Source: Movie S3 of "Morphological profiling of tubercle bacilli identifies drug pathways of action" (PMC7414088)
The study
The authors image Mycobacterium tuberculosis treated with many antibacterials, measure cell shape and staining, and ask whether these measurements can be used to group drugs by the pathway they act on. Live films of a related species, Mycobacterium smegmatis, are included for comparison.

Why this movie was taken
It is one of three films, each with a different drug. Here M. smegmatis (mc2 155 background) grows in a microfluidic device with a constant flow of rich medium at 37 °C: 10 h without drug, 6 h with moxifloxacin (0.781 µg/ml, a fluoroquinolone that acts on DNA), then 10 h of drug-free recovery. The cells carry RpoB-EGFP, an RNA polymerase subunit fused to a green fluorescent protein. Widefield microscopy, single panel; cells appear cyan-green on blue, but the colour scheme is not explained. 105 frames cover 26 h, so about 15 min apart if evenly spaced. No clock or scale bar is visible in the first and last frames.

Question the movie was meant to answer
Do the cells' shape, growth and RpoB-EGFP signal change with moxifloxacin exposure and its removal, and if so how and when?

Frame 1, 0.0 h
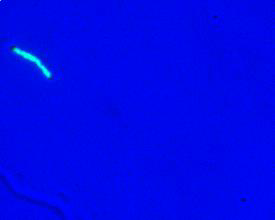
The system is *Mycobacterium smegmatis*, a rod-shaped bacterium that, as known from other work, builds new wall at its poles rather than along its sides, usually faster at the older pole (PMC10928101). It divides by a septum near mid-cell, and the daughters often snap into a V while still touching. RpoB is the β subunit of RNA polymerase, so RpoB-EGFP shows where polymerase sits, largely on the chromosome, and roughly how much of it the cell holds. Moxifloxacin will probe the link between DNA integrity and this growth cycle: it traps DNA gyrase on cut DNA. Gyrase is the only type II topoisomerase, and so the sole quinolone target, of the related *M. tuberculosis* (PMC2923608), and is presumably the main target here. The resulting breaks stall replication and transcription, and the SOS response can hold back division while the poles keep elongating. Washout then tests whether cells repair and resume dividing.

Now, at the start of the drug-free phase, the founder appears intact and well stocked with polymerase, its RpoB-EGFP filling nearly the whole rod. The signal fades at the extreme tips, perhaps because the nucleoid stops short of the poles. The rod bends near its middle and narrows slightly there, so it may be a cell close to division or two daughters still joined; one frame cannot decide. Growth cannot be judged yet, and the surrounding space is free for a microcolony.

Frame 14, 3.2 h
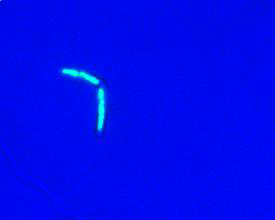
The founder is growing and has split its polymerase-bearing chromosomes into two sets, as a healthy cycle would. The whole rod lengthens about 1.9-fold in 3.2 h, a little slower than the roughly 3 h doubling usual for this species. RpoB-EGFP still runs unbroken through the bend at 1.2 h and parts there by 1.5 h. Most likely sister nucleoids move apart in that quarter hour and leave a polymerase-poor gap where a septum can form. The gap then widens as the rod grows, so it is a lasting separation. The lower, haloed signal from 0.2 to 1.0 h is defocus and not loss of polymerase.

By 3.2 h the two halves hinge sharply at that gap. This is probably the snap that follows septation, although the outline still looks continuous and the pair remains attached. The founder was therefore more likely one predivisional cell than two daughters. Within one half, RpoB-EGFP carries a shallow notch at 3.0 to 3.2 h, which may be no more than nucleoid texture. Cytoplasm free of polymerase caps the far pole of the other half, fitting nucleoids held back from the poles.

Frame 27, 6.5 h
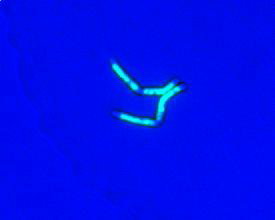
The siblings have completed their separation and each is dividing again, so the drug-free cycle is running well. Total cell length rises about 1.8-fold in 3.3 h, close to the founder's pace. From 4.2 h their newly made poles push past each other at the old hinge, and by 6.5 h they lie side by side. This confirms that the siblings have walled off and suggests that these new poles are elongating. Their tips hold little RpoB-EGFP, probably because wall growth runs ahead of the nucleoid.

RpoB-EGFP parts near the middle of the initially longer sibling by 5.0 h, and near the middle of the other by 5.2 to 5.5 h. Each then folds at that gap, the longer one by 5.5 h and the other by 6.0 h. Segregation again precedes the probable division snap, by roughly half an hour, giving four compartments about 2.5 h after the first hinge. Shallower notches come and go along both siblings and, by 6.0 h, their outer daughters; since they mark no later fold, they probably reflect bead-like nucleoid texture or focus.

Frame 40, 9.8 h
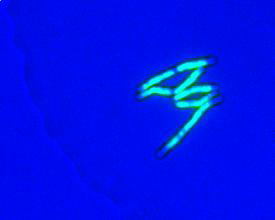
The colony completes another round of division just before moxifloxacin is due at 10 h, giving a healthy baseline. Between 6.5 and 8.0 h the four cells mainly elongate, and paired poles slide past each other at the two outer hinges, confirming that these daughters have walled off. The longer inner cell then folds sharply at mid-cell by 8.8 h and the other inner cell by 9.2 h, a little over 3 h after the previous round. One outer cell has a clear RpoB-EGFP gap near its middle by 9.8 h, so its chromosomes have probably segregated. The other is still one long rod with shifting notches that mark no reliable division site.

Total length rises about 1.9-fold. The outer cells, which carry the founder's poles, and the inner ones lengthen about equally within the error of tracing, so this small family shows no growth advantage for the older poles. The outer cells divide later nonetheless. Every cell still holds abundant polymerase, with polymerase-poor tips, so moxifloxacin will meet siblings at different cycle stages.

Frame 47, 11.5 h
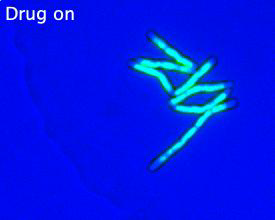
Moxifloxacin has been on for just over an hour, yet the cells keep growing and finish a division already under way. The outer cell that had a clear RpoB-EGFP gap at 9.8 h starts to bend there by 10.2 h. It then folds until its daughters form a narrow V at 11.5 h. Its chromosomes had probably segregated before the drug arrived, so septation and the snap needed no further DNA replication. A neighbouring inner daughter also bends into a fixed kink by 10.5 h, only about an hour after its birth. Its RpoB-EGFP runs unbroken through the kink, so pushing by neighbours is a likelier cause than division.

The other cells lengthen roughly 1.4-fold in 1.7 h, near the baseline pace, so any early gyrase poisoning has not yet stopped wall synthesis. Their RpoB-EGFP stays extended along the rods, without obvious nucleoid collapse or loss of polymerase. The undivided outer cell now shows a narrow gap near its middle at 11.2 and 11.5 h, perhaps late segregation, but no fold. It was already slow to divide before exposure, so its delay cannot be blamed on moxifloxacin. The inner cells are not yet due, so whether they fold on schedule will be the better test for a division block.

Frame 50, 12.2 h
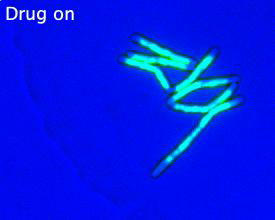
About 2.2 h into moxifloxacin, wall growth continues while division seems to pause. The outer daughters that formed the V close up side by side and their new poles now extend beyond the hinge, confirming that this septation finished. No other cell folds, although the inner cells' daughters reach the roughly 3 h interval seen before drug. That hints at a division block, but they are only just due.

Most cells lengthen roughly 1.1- to 1.2-fold in 0.75 h, so elongation is close to the baseline pace. Their RpoB-EGFP stays abundant, but polymerase-poor caps lengthen, most clearly at the outer pole of the undivided cell. Nucleoid expansion may be falling behind polar growth, as expected if trapped gyrase stalls replication; such caps existed before drug, so this is only suggestive. That cell's mid-cell gap does not widen into a stable separation, weakening my reading of late segregation. Gaps in other cells also shift or fade.

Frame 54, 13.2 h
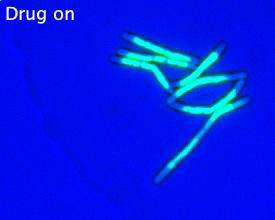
About 3.2 h into moxifloxacin, polar growth is separating from chromosome expansion, and the division block is more convincing. The inner cells' daughters have now gone about 4 h or more since folding, against roughly 3 h before drug, and no cell makes a new division fold. Cells still lengthen only about 1.1- to 1.2-fold over the hour, perhaps slightly below the baseline pace.

The RpoB-EGFP masses barely lengthen, and in the curved inner cells they shorten slightly, so polymerase-poor caps grow at most poles. Trapped gyrase probably stalls replication and may let nucleoids compact while wall synthesis continues; SOS could hold back septation, but neither is observed directly. Polymerase stays concentrated, arguing against wholesale release into the cytoplasm.

In the undivided outer cell, RpoB-EGFP breaks up near mid-cell, then leaves a long dim stretch by 13.0 h. I discounted separation there too soon at 12.2 h, though segregation and compaction remain indistinguishable, and no fold follows.

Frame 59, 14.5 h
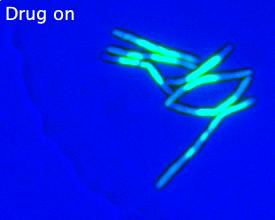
Moxifloxacin is now compacting the nucleoids outright while the cells keep elongating, more slowly. Most cells lengthen only about 1.1-fold in 1.25 h, against roughly 1.3-fold expected from the baseline, and none makes a new division fold, although the inner cells' daughters are more than 5 h past their last one. Their RpoB-EGFP masses shorten by roughly a quarter to a third, leaving long polymerase-poor caps. This is real retraction, beyond the lag seen at 12.2 h. Gyrase-trapped breaks probably stop replication and let damaged chromosomes condense. In *E. coli*, ciprofloxacin damage drives such compaction through RecN and RecA (PMC12462666).

The cells compact in two ways. Both curved inner cells, the cell beside the upper one and the uppermost cell end with one central mass. The kinked cell and the second outer daughter hold two masses each, split near mid-cell by 14.2 h and still apart at 14.5 h. In *M. smegmatis* treated with the older quinolone nalidixic acid, two clusters form when replication was more than half done (PMC6761567), so these may be sister chromosomes stranded without division. In the long undivided cell, polymerase on the outer-pole side breaks into two small clumps that retract inward, more like fragmentation. The lower curved cell opens a gap by 14.0 h, then closes it by 14.3 h, unlike lasting sister separation.

The caps also brighten modestly. Some polymerase may be unbound as accessible DNA shrinks, though new synthesis or focus could contribute.

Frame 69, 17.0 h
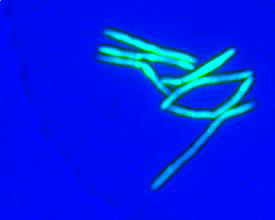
The cells' RNA polymerase is leaving the compact nucleoids and spreading through the cytoplasm, mostly while moxifloxacin is still present. From about 15.0 h the caps of the curved inner cells fill as their RpoB-EGFP masses blur, and by 15.7 h signal reaches nearly pole to pole. The uppermost cell follows by about 15.5 h and the cell beside the upper curved one by about 16 h. The long undivided cell loses both clumps over the same period and becomes fairly evenly dim. The two cells with split masses lag: the second outer daughter evens out by about 16.5 h, and the kinked cell retains a fading patch at 17.0 h.

Filling of caps that nucleoids previously left empty suggests polymerase is detaching as broken chromosomes are degraded or stop supporting transcription. Nucleoid re-expansion is possible but explains this less well.

Elongation has nearly stopped, at most about 1.1-fold in 2.5 h, with no new folds. It seems to stop cell by cell: the outer pole of the long undivided cell has nearly halted by about 15.5 h, while that of the lagging second outer daughter still creeps outward until about 17 h. This fits growth failing as polymerase is released. The cells keep intact outlines without visible lysis. The drug label disappears by 16.5 h, but early washout restores neither growth nor compact nucleoids.

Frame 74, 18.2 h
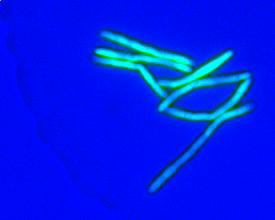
More than 2 h after nominal washout, the cells still show no recovery: polymerase keeps dispersing and growth stays arrested. At the end of the colony that lagged, the remaining RpoB-EGFP patch beside the kink fades as signal evens out along that arm. The adjoining arm brightens at the same time, although refocusing may contribute. Neighbouring cells also become smoother, so the late cells are converging on the diffuse state the others had already reached. This fits continued loss of chromosome-bound polymerase after the drug has gone, probably because breaks outlast gyrase inhibition.

The long undivided cell and curved inner cells dim modestly, as they would if polymerase were degraded or leaking faster than it is replaced; bleaching could contribute. Cell lengths do not change measurably and no new fold appears. Intact outlines and retained signal argue against gross lysis, but do not show that the cells are viable.

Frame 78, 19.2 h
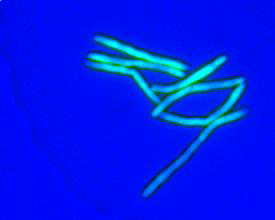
About 3.2 h after nominal washout, roughly one pre-drug generation, the cells remain arrested: none measurably lengthens or makes a new fold, and the colony shifts only as a unit. Simple persistence of drug in the channel is a less likely explanation with each hour of flow. More probably the damage now sustains itself, with chromosomes too broken to template new transcription, though drug retained on gyrase cannot be excluded.

RpoB-EGFP stays diffuse, and no compact nucleoid reforms. The late-responding cells, the second outer daughter and the kinked cell, each dim by nearly a tenth by 19.2 h. The cell beside the upper curved inner cell dims by a similar amount, mostly at its ends. The curved inner cells and the long undivided cell lose less, and the upper curved and long cells hardly change under the same exposures, so bleaching or focus alone does not explain the difference. The late cells are probably now losing polymerase that they no longer replace. The long undivided cell remains the dimmest. Its outline and its neighbours' stay intact, so any death so far is without visible lysis.

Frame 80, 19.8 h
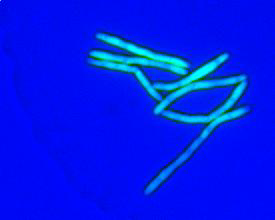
The cells remain arrested about 3.8 h after nominal washout. None measurably lengthens, bends at a new division site or rebuilds a compact nucleoid, and the colony drifts only as a unit. A purely SOS-type division block would leave the poles elongating, as they did early in the drug, so the continued halt in elongation points to a broader failure. Probably, damaged chromosomes no longer support enough gene expression for wall growth. A long repair pause is still possible.

RpoB-EGFP stays spread along the rods, with one exception: the cell alongside the upper curved inner cell keeps a brighter middle with dimmer ends. The kinked cell is a few per cent dimmer, continuing its decline, while the long undivided cell does not change; half an hour is too short to make more of it. The long undivided cell is still much dimmer than the late-responding cells, so the cells keep unequal polymerase pools despite the shared arrest. Their envelopes keep their outlines and retain the fusion protein, with no visible lysis.

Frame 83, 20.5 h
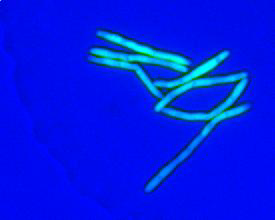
The cells stay arrested 4.5 h after nominal washout, about one and a half pre-drug generations. None measurably lengthens or makes a new division fold, and the colony moves only as a unit. Any repair under way has not yet restored enough gene expression and wall synthesis for visible growth. A long lag is still possible, but the pause increasingly looks like lasting damage.

The kinked cell and its neighbour, the second outer daughter, drift about 5% dimmer, while the long undivided cell neither recovers nor loses signal. The cell alongside the upper curved inner cell keeps its brighter middle throughout, so this is not a nucleoid newly reforming. Its body is also wider there, by roughly a fifth compared with its outer end, in a stretch clear of its neighbours. A thicker cell body therefore supplies part of the extra signal, though polymerase still held on residual DNA may add to it. This swelling is slight, and envelopes still retain the fusion protein, without visible lysis.

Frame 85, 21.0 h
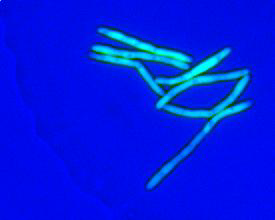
The cells remain arrested 5 h after nominal washout. Over this half hour none measurably lengthens or folds at a new site, and the colony shifts as a unit with its cell contacts unchanged. This is too short to show slow growth by itself, but together with the preceding hours it means the poles have not restarted wall synthesis at anything near the pre-drug pace.

RpoB-EGFP also keeps its pattern. The cell beside the upper curved inner cell retains its bright, thick middle, and the uppermost cell keeps faint uneven patches along its length. Because these neither spread nor sharpen, they probably reflect leftover polymerase distribution or cell thickness, not chromosomes being rebuilt. The long undivided cell stays dim without fading further, so its pool seems neither replenished nor rapidly lost. Intact outlines and retained fusion protein still cannot distinguish dormant cells from dead ones.

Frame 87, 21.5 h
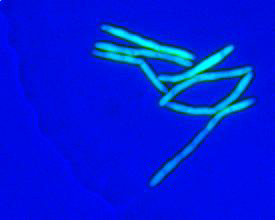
The cells remain arrested 5.5 h after nominal washout, nearly two pre-drug generations. None measurably lengthens or folds at a new site, and poles that meet neighbours keep the same contacts as the whole colony shifts together. Polar wall synthesis has therefore not visibly restarted, most likely because damaged chromosomes still cannot support enough gene expression, though slow repair remains possible.

RpoB-EGFP stays spread through the rods without gathering into new nucleoid-like masses. The faint uneven stretches in the uppermost cell keep their places along the rod, so they are neither dispersing nor being rebuilt. The cell beside the upper curved inner cell keeps its bright middle, and the long undivided cell stays dim without further loss. Stable, unequal pools fit little net synthesis or degradation of polymerase, with envelopes still intact enough to retain it.

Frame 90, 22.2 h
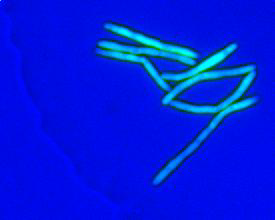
The cells remain arrested 6.2 h after nominal washout, so the drug-free period now slightly exceeds the drug exposure and spans about two pre-drug generations. None measurably lengthens or folds at a new division site, and the cells keep their contacts while the colony shifts as a unit. Flow has had ample time to clear free drug, so the block more likely lies within the cells, probably in unrepaired chromosomes that cannot support the gene expression needed for wall growth. A very long lag is still possible.

RpoB-EGFP stays spread along the rods, with no compact nucleoids re-forming. The second outer daughter, beside the uppermost cell, dims by nearly a tenth over this interval while the others hold to within a few per cent. As a late responder it may still be losing polymerase, although its tight packing between neighbours makes focus harder to exclude. The long undivided cell remains dimmest without clear further loss. Envelopes still hold the fusion protein, which argues against lysis but does not show viability.

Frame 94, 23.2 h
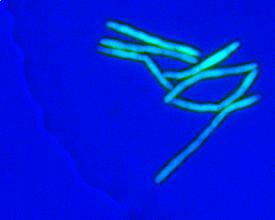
The cells remain arrested 7.2 h after nominal washout, more than two pre-drug generations. At the pre-drug pace this hour alone should have lengthened them about 1.2-fold, yet none measurably elongates or folds at a new division site. The outer pole of the long undivided cell has open space ahead of it and still does not advance relative to its neighbours, so crowding cannot explain the halt. Polar wall synthesis is more likely limited from within, probably by chromosomes too damaged to support enough gene expression.

RpoB-EGFP stays diffuse, without new nucleoid-like masses, and the cells keep their unequal levels: brightest in the thick middle of the cell beside the upper curved inner cell, dimmest in the long undivided one. Steady pools fit little net polymerase synthesis or loss. The rods keep their width and contents, so their envelopes have not grossly failed, but this still cannot separate deep dormancy from death without lysis.

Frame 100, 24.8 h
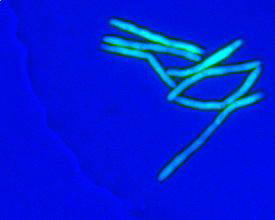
The cells remain arrested 8.8 h after nominal washout, close to three pre-drug generations. At the pre-drug pace these 1.5 h should have lengthened them about 1.3- to 1.4-fold, yet end-to-end lengths of the uppermost cell and the long undivided cell stay the same within measuring error. No cell folds at a new division site, and neighbours keep their contacts as the colony shifts as a unit. A short post-antibiotic lag now looks unlikely. Chromosome damage beyond repair is the more probable cause, since fluoroquinolones are known from other work to kill mycobacteria, but deep dormancy is not excluded.

RpoB-EGFP stays spread along the rods at the same unequal levels, without new nucleoid-like masses. This persistence need not mean that transcription continues: EGFP is stable and can keep fluorescing in an inactive cell whose envelope holds. The rods neither swell nor empty, so any death has left the cell wall standing.

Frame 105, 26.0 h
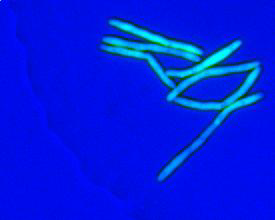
The cells end the movie still arrested, 10 h after nominal washout and more than three pre-drug generations. The last 1.25 h should have lengthened them about 1.3-fold at the old pace, yet none measurably elongates or folds at a new division site. Contacts between neighbours shift only slightly, with no lengthening. RpoB-EGFP stays spread at the same unequal levels. These have hardly changed for several hours of continued exposure, so bleaching is slow and the retained pool is stable. A small brighter spot in the long undivided cell is a little clearer at 26.0 h, but it was already faintly present and is no sign of a nucleoid reforming.

Across the movie, moxifloxacin first uncouples division from growth, then compacts nucleoids as elongation slows, and finally disperses polymerase as growth stops. Removing it reverses none of these effects within 10 h. In other work on *M. smegmatis*, nalidixic acid compacted nucleoids without dispersing them during exposure, and they recovered their normal pattern after washout (PMC6761567). Dispersal may therefore mark damage beyond that reversible stage. Lasting gyrase-linked chromosome damage is the likeliest cause, though DNA breaks and SOS were not measured. Intact envelopes leave death without lysis and deep dormancy both possible, and this one small lineage cannot show how often other cells recover.

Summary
*M. smegmatis* lengthens by adding wall at its poles. Its polymerase-bearing chromosomes usually part before the cell folds and divides. From 0 to 9.8 h the founder and its descendants do this about every 3 h, producing six compartments. Moxifloxacin starts at 10 h. One division already under way finishes by 11.5 h, making seven cells, which then elongate without further division folds. From 12.2 to 14.5 h, RpoB-EGFP masses stop expanding and then shorten, to one central mass in four cells and two in two others, leaving long polymerase-poor caps as elongation slows. Between about 15.0 and 17.0 h polymerase spreads nearly pole to pole and growth almost stops; the last cell follows by about 18.2 h. Washout at about 16 h brings no visible growth, division or nucleoid-like masses by 26.0 h, although the envelopes still hold fusion protein. Probably, trapped gyrase breaks chromosomes beyond ready repair, so gene expression can no longer sustain growth. DNA breaks, SOS and transcription were not measured.

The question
The movie answers clearly for this lineage that growth, division and RpoB-EGFP change, and only partly for shape and cause. New division folds cease after 11.5 h, convincingly by 13.2 h. Masses shorten by 14.5 h, and signal disperses from about 15.0 to 18.2 h. Shape changes little. Arrested cells end only modestly longer than a pre-drug cell about to divide, apart from the long undivided cell, and one cell is about a fifth wider at mid-body than at its end. Comparing 12.2 with 18.2 h shows polymerase dispersal; comparing 18.2, 21.5 and 26.0 h shows no recovery. The companion ethambutol and rifampicin films also show no clear regrowth within 10 h of washout, so lack of recovery is not specific to moxifloxacin. Their cells keep distinct RpoB-EGFP masses, however, so dispersal is not a general result of arrest or imaging. With one small lineage and no parallel untreated cells, recovery frequency and light damage remain open.

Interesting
First, polymerase masses shorten before they disperse, and elongation nearly stops around dispersal, apparently cell by cell. In *M. smegmatis*, nalidixic acid compacts nucleoids reversibly without dispersing them (PMC6761567), so dispersal may mark a shift from damaged but organised DNA to transcriptional collapse. I am confident of the order, less of the cause. Imaging RpoB with a DNA-binding marker, a RecA reporter and a nascent-RNA label would test it.

Second, dispersal is staggered. The four cells with one compact mass and the long undivided cell with fragmented clumps lead, and the two cells with paired masses lag. Two sisters from the last division fall on opposite sides, so lineage alone does not explain it. How far replication had gone when the drug arrived may set how quickly damage acts. The stagger is clear, but with seven cells this explanation is a guess. Tracking replication forks across many lineages, with controls for position and focus, would test it.

Third, after dispersal some cells dim for several hours while others hold steady, and unequal RpoB-EGFP pools then stay level to the end without visible lysis. These cells may be dead with standing walls or deeply dormant, and the image cannot decide. A membrane-integrity dye, an inducible second reporter and longer recovery would help separate the two.

